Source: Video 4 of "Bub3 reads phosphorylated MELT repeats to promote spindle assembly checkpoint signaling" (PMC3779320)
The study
The authors use purified proteins, crystallography and live budding yeast (Saccharomyces cerevisiae) to ask how Bub1 and Bub3, which bind each other, are recruited to kinetochores, the protein assemblies that link chromosomes to spindle microtubules.

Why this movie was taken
It tests a Bub3 mutant in dividing cells. The cells lack their own BUB3 gene and instead carry Bub3 with two arginines changed to alanine (R217A–R239A), fused to three copies of mCherry. Bub1 is tagged with GFP in the same cells. Left panel: Bub1–GFP. Right panel: mutant Bub3-mCherry, same field. Both are shown in grey. There is no separate kinetochore marker in this strain. Wide-field fluorescence, 60x objective, 30°C, cells growing in a microfluidic chamber. The printed clock runs from 0 to 180 min over 37 frames, so about 5 min per frame (inferred). No scale bar is given.

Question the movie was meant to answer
How are Bub1 and the mutant Bub3 distributed inside the cells, and does this change as the cells bud and divide?

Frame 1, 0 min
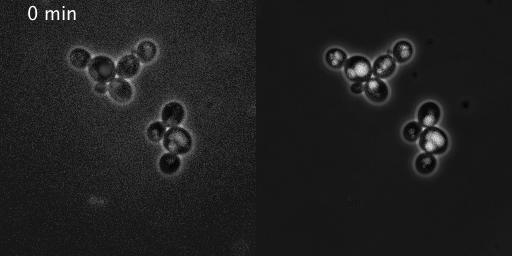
Budding yeast gathers its 16 centromeres into a tight cluster, so a protein loaded onto kinetochores normally appears as one or two sharp nuclear dots. In early mitosis, the kinase Mps1 phosphorylates MELT repeats on the kinetochore protein Spc105. From other work, the Bub3 propeller binds these phosphorylated repeats and brings its partner Bub1, which helps delay anaphase until chromosomes attach properly. Bub1 normally leaves once they have. R217 and R239 are basic residues that probably contact the MELT phosphate. Replacing them with alanine asks whether Bub3 can still reach kinetochores, and whether Bub1 can get there without it.

At the start, two small groups of cells are at mixed cycle stages; one cell in the upper group carries a small bud, so it has begun a new cycle. Mutant Bub3 is plentiful but fills broad, rounded compartments without an obvious kinetochore-like dot. Some of this is probably nuclear, but several cells hold two or more bright bodies, and mCherry often persists in vacuoles, so not every body need be a nucleus. The small bud lacks this signal, as expected if its nucleus is still in the mother. Bub1–GFP is faint and diffuse, with no convincing focus. One frame cannot separate failed recruitment from cells simply being outside early mitosis; following them through division can.

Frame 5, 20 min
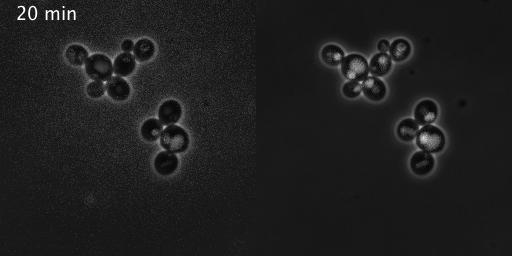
The early-budded cell in the upper group is probably moving from bud growth toward nuclear division. Its bud enlarges steadily and stays nearly free of mutant Bub3 through 15 min. The mother's Bub3-filled body meanwhile shifts and stretches toward the neck, and by 20 min signal lies on both sides of it. A nucleus drawn into the neck by the spindle would do this, carrying soluble Bub3 with it, but an inherited vacuole could look similar. If it is the nucleus, this cell went through early mitosis, when Bub3 should load, with no sharp Bub3 dot seen, though 5-min sampling could miss a brief one.

A second bud, barely visible at the start between the right-hand outermost cell and its inner neighbour, has grown clearly, so the cells are still cycling. In the lower group, the top cell's Bub3 body is drawn out toward the smaller left-hand cell at 5 min and then rounds up, while Bub3 signal in the left-hand cell nearly doubles by 20 min. These two may be a mother and bud finishing nuclear division, but drifting focus could also explain it.

Bub1–GFP remains mostly diffuse. One faint spot in that left-hand cell, on the side facing the largest cell, matches no sharp Bub3 dot and needs to persist before it counts as a kinetochore focus.

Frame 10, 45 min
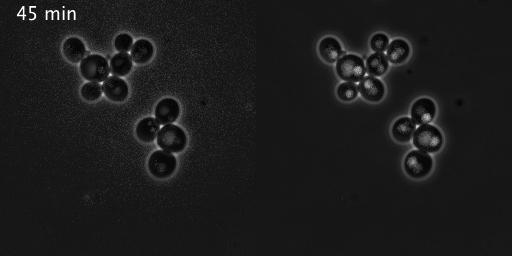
Two cells pull their nuclei through the bud neck and divide them, and mutant Bub3 travels along as diffuse nuclear cargo rather than kinetochore dots. In the lower group, the compact Bub3 body of the largest cell swings to the neck by 30 min, stretches across it at 35 min, and by 40 min lies in two parts, one at the mother's far side and one in the lowest cell, which is therefore its bud. This speed fits anaphase. The broader, dimmer body left behind in the mother is probably a vacuole. The small upper bud gains Bub3 the same way: the inner neighbour's Bub3 body draws out toward the neck at 35 min and signal lies in the bud by 40–45 min, so the inner cell is the mother. The earlier-budded pair now keeps separate bodies, supporting nuclear division there.

Neither dividing cell shows a sharp Bub1 or Bub3 dot beforehand, consistent with weakened kinetochore binding, though brief foci could be missed. The Bub1 spot in the lower group's left-hand cell lasts to about 35–40 min and then breaks up. At 25–30 min it overlies a small, faint, rounded Bub3 body, well away from the brightest one, so it is more likely a vacuole or similar compartment than a kinetochore.

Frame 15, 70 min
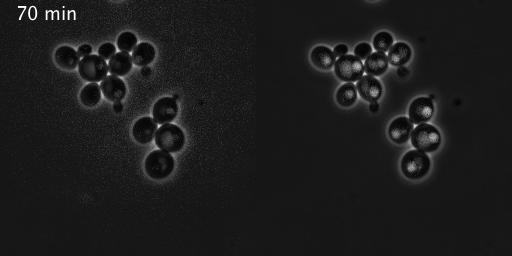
Several cells have passed Start and begun a new cycle, in which Cdc42-directed secretion typically builds a bud at one chosen site. The lower cell of the upper group and the top cell of the lower group become pointed by 50–55 min, then put out small buds; three more buds grow around the upper group, two of them wedged between cells, so their mothers are uncertain. All five buds lack mutant Bub3. In the lower group, the mother and daughter that recently divided their nucleus stay unbudded.

The compact Bub3 body crosses toward the bud in both pointed cells, by about 60 min in the lower group and 65 min in the upper. This fits a nucleus drawn toward the neck by cytoplasmic microtubules and strengthens its nuclear identity over a vacuole.

In other work, Bub1 is already on kinetochores in small-budded cells. Here mutant Bub3 stays diffuse and Bub1–GFP shows only weak, shifting patches, again suggesting poor recruitment, although the dim GFP limits that conclusion.

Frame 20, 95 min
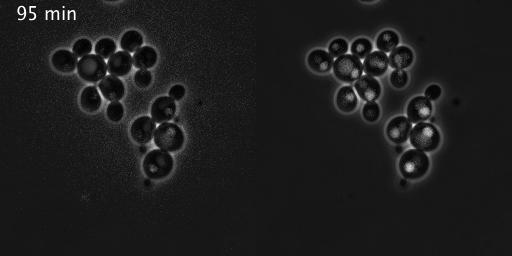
Three cells in the upper group carry their nuclei into anaphase in succession, which identifies the mothers of the wedged buds left uncertain earlier. The large central cell is first: its compact Bub3 body stretches toward the inner wedged bud at 75 min, part enters that bud at 80 min, and by 85 min the mother's share lies on the opposite side. The left-hand outermost cell divides its nucleus into the other wedged bud by 90–95 min. The right-hand cell now has Bub3 signal reaching through its neck, probably a nucleus entering the bud. Mutant Bub3 remains diffuse throughout, with no kinetochore-like dot before separation.

In the lower group, three tiny buds appear by 95 min. One belongs to the recently born lowest cell; the other two probably belong to its mother and the left-hand cell, so the mutant cells keep cycling.

Bub1–GFP builds up over the nucleus of the lowest cell as that cell approaches and begins budding. The soft patch was almost absent at 70 min, at under a tenth of the Bub3 signal there, and reaches roughly a third or more by 85–95 min, while Bub3 itself rises by less than half. Bleed-through would keep a fixed ratio, so the nucleus is probably gaining Bub1. The patch stays broad, without a kinetochore-like point.

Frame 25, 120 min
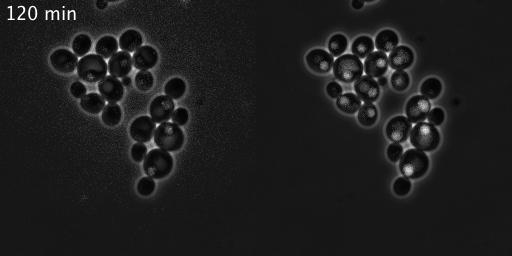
The last two nuclei of the upper group's current round go through anaphase, and mutant Bub3 again travels as diffuse nuclear cargo. In the right-hand pair, Bub3 resolves into one body on each side of the neck by 105 min. In the lower cell, the Bub3 body reaches the neck at 100 min, stretches through it at 105 and lies in two separated parts by 110, so the spindle probably elongates within 5–10 min.

New cycles follow: the lower-left cell buds at about 100–105 min, and another tiny bud, mother uncertain, appears by 115.

In the lower group, four Bub3-free buds enlarge. The top cell is the most informative: its Bub3 body shifts to the bud side by 105 min and stays undivided through 120, so its nucleus is probably waiting before anaphase. No Bub3 dot forms across these frames, making a missed brief focus less likely here.

Bub1–GFP forms soft patches over the nuclei of the top, largest and lowest cells, at about 30–40% of the Bub3 signal there. The left-hand cell's nucleus, somewhat dimmer in Bub3, shows only about 10–20%. That difference is too large for bleed-through alone, so these budded cells probably hold nuclear Bub1, without concentrating it at kinetochores.

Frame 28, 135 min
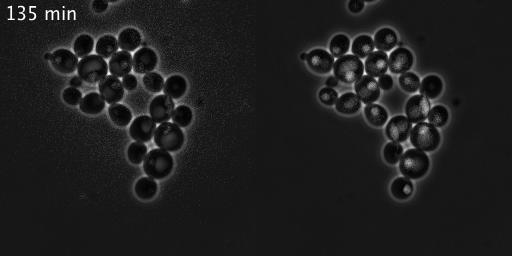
The lower group's four budded cells enter nuclear division nearly together, and mutant Bub3 rides with the nuclei without first forming a kinetochore-like dot. In the lowest cell, the Bub3 body lengthens toward the neck by 125 min, threads through at 130 and lies separately in mother and bud by 135, as expected for anaphase spindle elongation. The right-hand bud gains Bub3 as the largest cell's body dims, which identifies its probable mother. The left cell's body stretches toward its bud from 130 min. The top cell, which seemed to be waiting, stretches only at 135, so its pre-anaphase period was followed across several frames without a Bub3 focus.

In the upper group, the lower-left cell's bud acquires Bub3 by 130 min, probably through nuclear entry. The left-hand outermost cell's Bub3 body moves to its outer side as that side points and buds, so nuclear positioning begins early.

Bub1–GFP drops out of nuclei as they divide. In the lowest cell the soft patch falls to about a third of its 120-min level by 130, while Bub3 in the same nucleus falls only by a quarter, and the new bud nucleus at 135 is bright in Bub3 but almost dark in Bub1. Sharing one pool between two nuclei would dilute both proteins alike, so Bub1 is probably destroyed or leaves the nucleus. Patches in the largest and top cells also weaken at this step.

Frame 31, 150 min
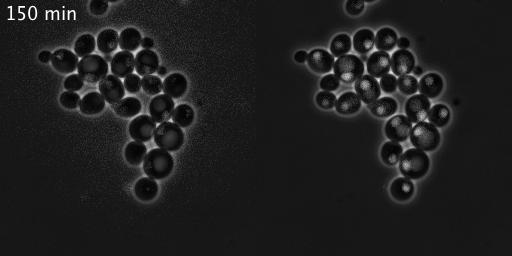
The lower group completes its nearly synchronous round of nuclear division, and mutant Bub3 is shared between mothers and buds as diffuse nuclear protein. The top cell's stretched Bub3 body breaks up after 140 min: signal appears faintly in its upper bud at 140 and forms a distinct body by 150, while the mother's share moves to the opposite side by 145. The left cell does the same with its lower bud. This separation fits late-anaphase spindle elongation, which probably drives the two nuclei apart; the bud signal may then sharpen as each nucleus rounds up or moves into focus.

In the upper group, two small buds on the right-hand side and the left-hand outermost cell's bud enlarge. Two older buds still lack Bub3, while compact, undivided bodies persist in neighbouring cells, so their mothers have probably not reached anaphase.

These compact bodies are nucleus-sized rather than point-like. The newborn nucleus at the bottom of the lower group carries strong Bub3 but almost no Bub1–GFP, so Bub3 signal does not by itself produce a patch. Bub1 is low in the lowest mother too, whereas the top cell's soft patch returns by 145–150 min; loss after division is therefore not uniform. Neither protein shows clear kinetochore enrichment before or after division.

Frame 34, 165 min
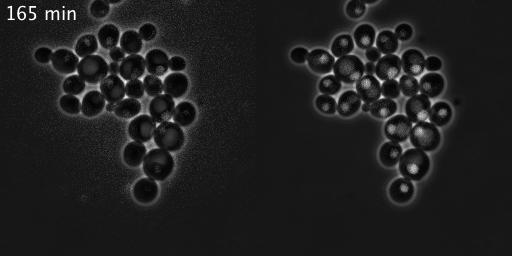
Two upper-group cells send nuclei into their buds, with mutant Bub3 again behaving as diffuse nuclear cargo. The large central cell's compact Bub3 body flattens at 155 min as faint signal enters the older left-hand bud. By 160–165 min the bud holds its own body and the mother's share has moved away, so this is probably anaphase, and it identifies that bud's mother. The top-right cell probably follows: its Bub3 body spreads and dims, and signal appears in its bud at 165.

The other older bud still lacks Bub3. The inner cell above it, probably its mother, brings its nucleus alongside by 155 and keeps it undivided through 165, with no kinetochore-like Bub3 dot.

Three tiny Bub3-free buds appear or enlarge among the upper cells, showing new cycle entry. The lower group's recently divided cells remain unbudded, consistent with G1.

Bub1–GFP forms a soft patch over the Bub3 body in the right-hand budded cell, whereas the newborn lowest cell, also bright in Bub3, stays almost dark in Bub1. The contrast favours nuclear Bub1 that is higher before mitosis than just after it, over bleed-through, but the patch is not a sharp kinetochore focus.

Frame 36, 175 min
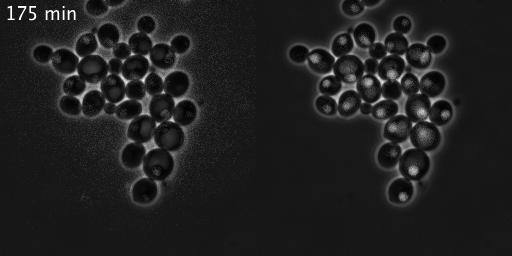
Mutant Bub3 follows nuclei into position for division in two upper-group cells. In the right-hand budded cell, the compact Bub3 body leaves the side away from the bud and reaches the bud side by 170 min, staying there undivided at 175. In the left-hand outermost cell, the body lies far from the bud at 165 min and presses against the neck by 175. Cytoplasmic microtubules probably pull both. A soft Bub1–GFP patch moves with each nucleus, which rules out a fixed autofluorescent body; newborn nuclei in the lower group, bright in Bub3 but nearly dark in Bub1, argue against simple bleed-through.

The inner cell with the older, still Bub3-free bud keeps its nucleus beside that bud without dividing it, extending its pre-anaphase wait with no kinetochore-like Bub3 dot. The top-right pair retains Bub3 in mother and bud, supporting completed nuclear separation.

New cycles begin: tiny buds appear beside the top cells and the inner right-hand cells. In the lower group, a tiny bud appears beside the lowest mother and its recent daughter, and the left cell becomes slightly pointed, so G1 is probably ending there. Bub1 signal strengthens again over the lowest mother's nucleus from 170 min, consistent with a pool rebuilt for the new cycle, but it remains too broad and irregular for a clear kinetochore focus.

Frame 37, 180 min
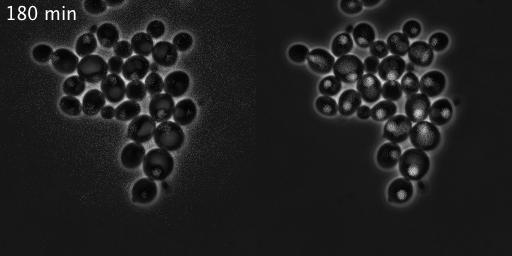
Several upper-group nuclei move into or begin anaphase, carrying mutant Bub3. In the right-hand budded cell, the nucleus positioned at the bud side by 170 min divides: the mother's Bub3 body dims and spreads while the previously dark bud gains its own body within 5 min, a speed that fits spindle elongation. The left-hand outermost cell's nucleus, round at the neck at 175 min, is now drawn out along the mother–bud axis, though its bud is still dark. A top cell's bud also gains a faint Bub3 body as the mother's flattens. The inner cell that held its nucleus beside its bud from 155 min now pushes a small Bub3 tip through the neck, probably the first nuclear entry. Its wait was sampled over several frames without a kinetochore-like dot.

In the lower group, the left cell's point sharpens and the lowest cell becomes pointed, probably early bud growth.

Bub1–GFP keeps only soft nuclear patches. Across repeated divisions, mutant Bub3 appears nuclear but not focused, and Bub1 forms no clear kinetochore focus. The study's companion movie with wild-type Bub3 shows sharp Bub1 dots several times stronger than any patch here, so imaging could have caught such dots. This is consistent with the arginines being needed to recruit both proteins, although weak or brief binding remains possible.

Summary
In early mitosis, Mps1 phosphorylates MELT repeats on Spc105. In other work, Bub3 binds these repeats and brings Bub1 to kinetochores, where Bub1 supports the checkpoint [PMC3791468]. Here, Bub3 lacking two arginines that probably contact the phosphate stays abundant and appears largely nuclear, though some signal may be vacuolar. It is absent from young buds and arrives when a nucleus probably enters them. The lower group's largest cell shows this at 30–40 min, and upper cells follow at 75–110 min. After new buds form, the lower group divides again at 125–150 min, nearly together, and upper cells divide at 155–180 min. Bodies of nuclear size move to the neck, stretch and separate within about 5–15 min, as expected for anaphase spindle elongation. Bub1–GFP remains faint, in soft nuclear patches that, in the best-followed cell, build up around budding and fade at nuclear division. Two small groups become a crowded colony of roughly thirty cell bodies, so the cells keep proliferating.

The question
The movie largely answers. Mutant Bub3 is diffuse in probable nuclei, and Bub1 is weak and diffuse, with soft patches over some nuclei. Budding and division move and partition the Bub3 pool, but neither protein forms a clear, lasting kinetochore-like dot. The best evidence comes from cells sampled repeatedly before anaphase: the lower group's top cell (105–135 min) and an upper inner cell (155–180 min). The study's companion movies supply the controls. With wild-type Bub3, Bub1 forms sharp dots at the same frame interval, several times stronger in contrast than any patch here. With the same mutant Bub3 and the kinetochore marker Mtw1, sharp Mtw1 dots lie in or near compact bodies where mutant Bub3 stays diffuse, supporting their nuclear identity. This is consistent with the arginines being needed to recruit both proteins. Dim GFP and 5-min sampling leave weak or brief binding possible.

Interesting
1. Time from bud-site growth to nuclear division varies. The lower group's top cell and the upper group's lower cell both become pointed by 50–55 min, but the first stretches its nucleus only at 135 min and the second at 105 min. Slow bud growth, delayed attachment or residual checkpoint activity could explain this. The difference is clear, its cause unknown. Marking spindle poles and securin, with and without *MAD2*, would test it.

2. Young buds stay dark until a nucleus probably enters, suggesting that mutant Bub3 is strongly retained in nuclei. Confidence is moderate, because size of the tagged protein or vacuolar mCherry could contribute. A nuclear-envelope marker and photobleaching would measure exchange.

3. Nuclear Bub1 seems to follow the cell cycle even without kinetochore dots. In the lower group's lowest cell, Bub1 rises from about a tenth of the Bub3 signal at 70 min to roughly a third or more at 85–110 min, then falls to about 15% by 130–135 min as the nucleus divides. Its daughter's nucleus is bright in Bub3 but nearly dark in Bub1, so bleed-through is not the explanation. Bub1 might be made before mitosis and destroyed during it, perhaps through the APC/C, independently of kinetochore binding. Confidence is moderate: the GFP is dim, and the top cell regains its patch soon after dividing. Timing total Bub1 by western blot in synchronised cells, with and without APC/C activity, would test this.

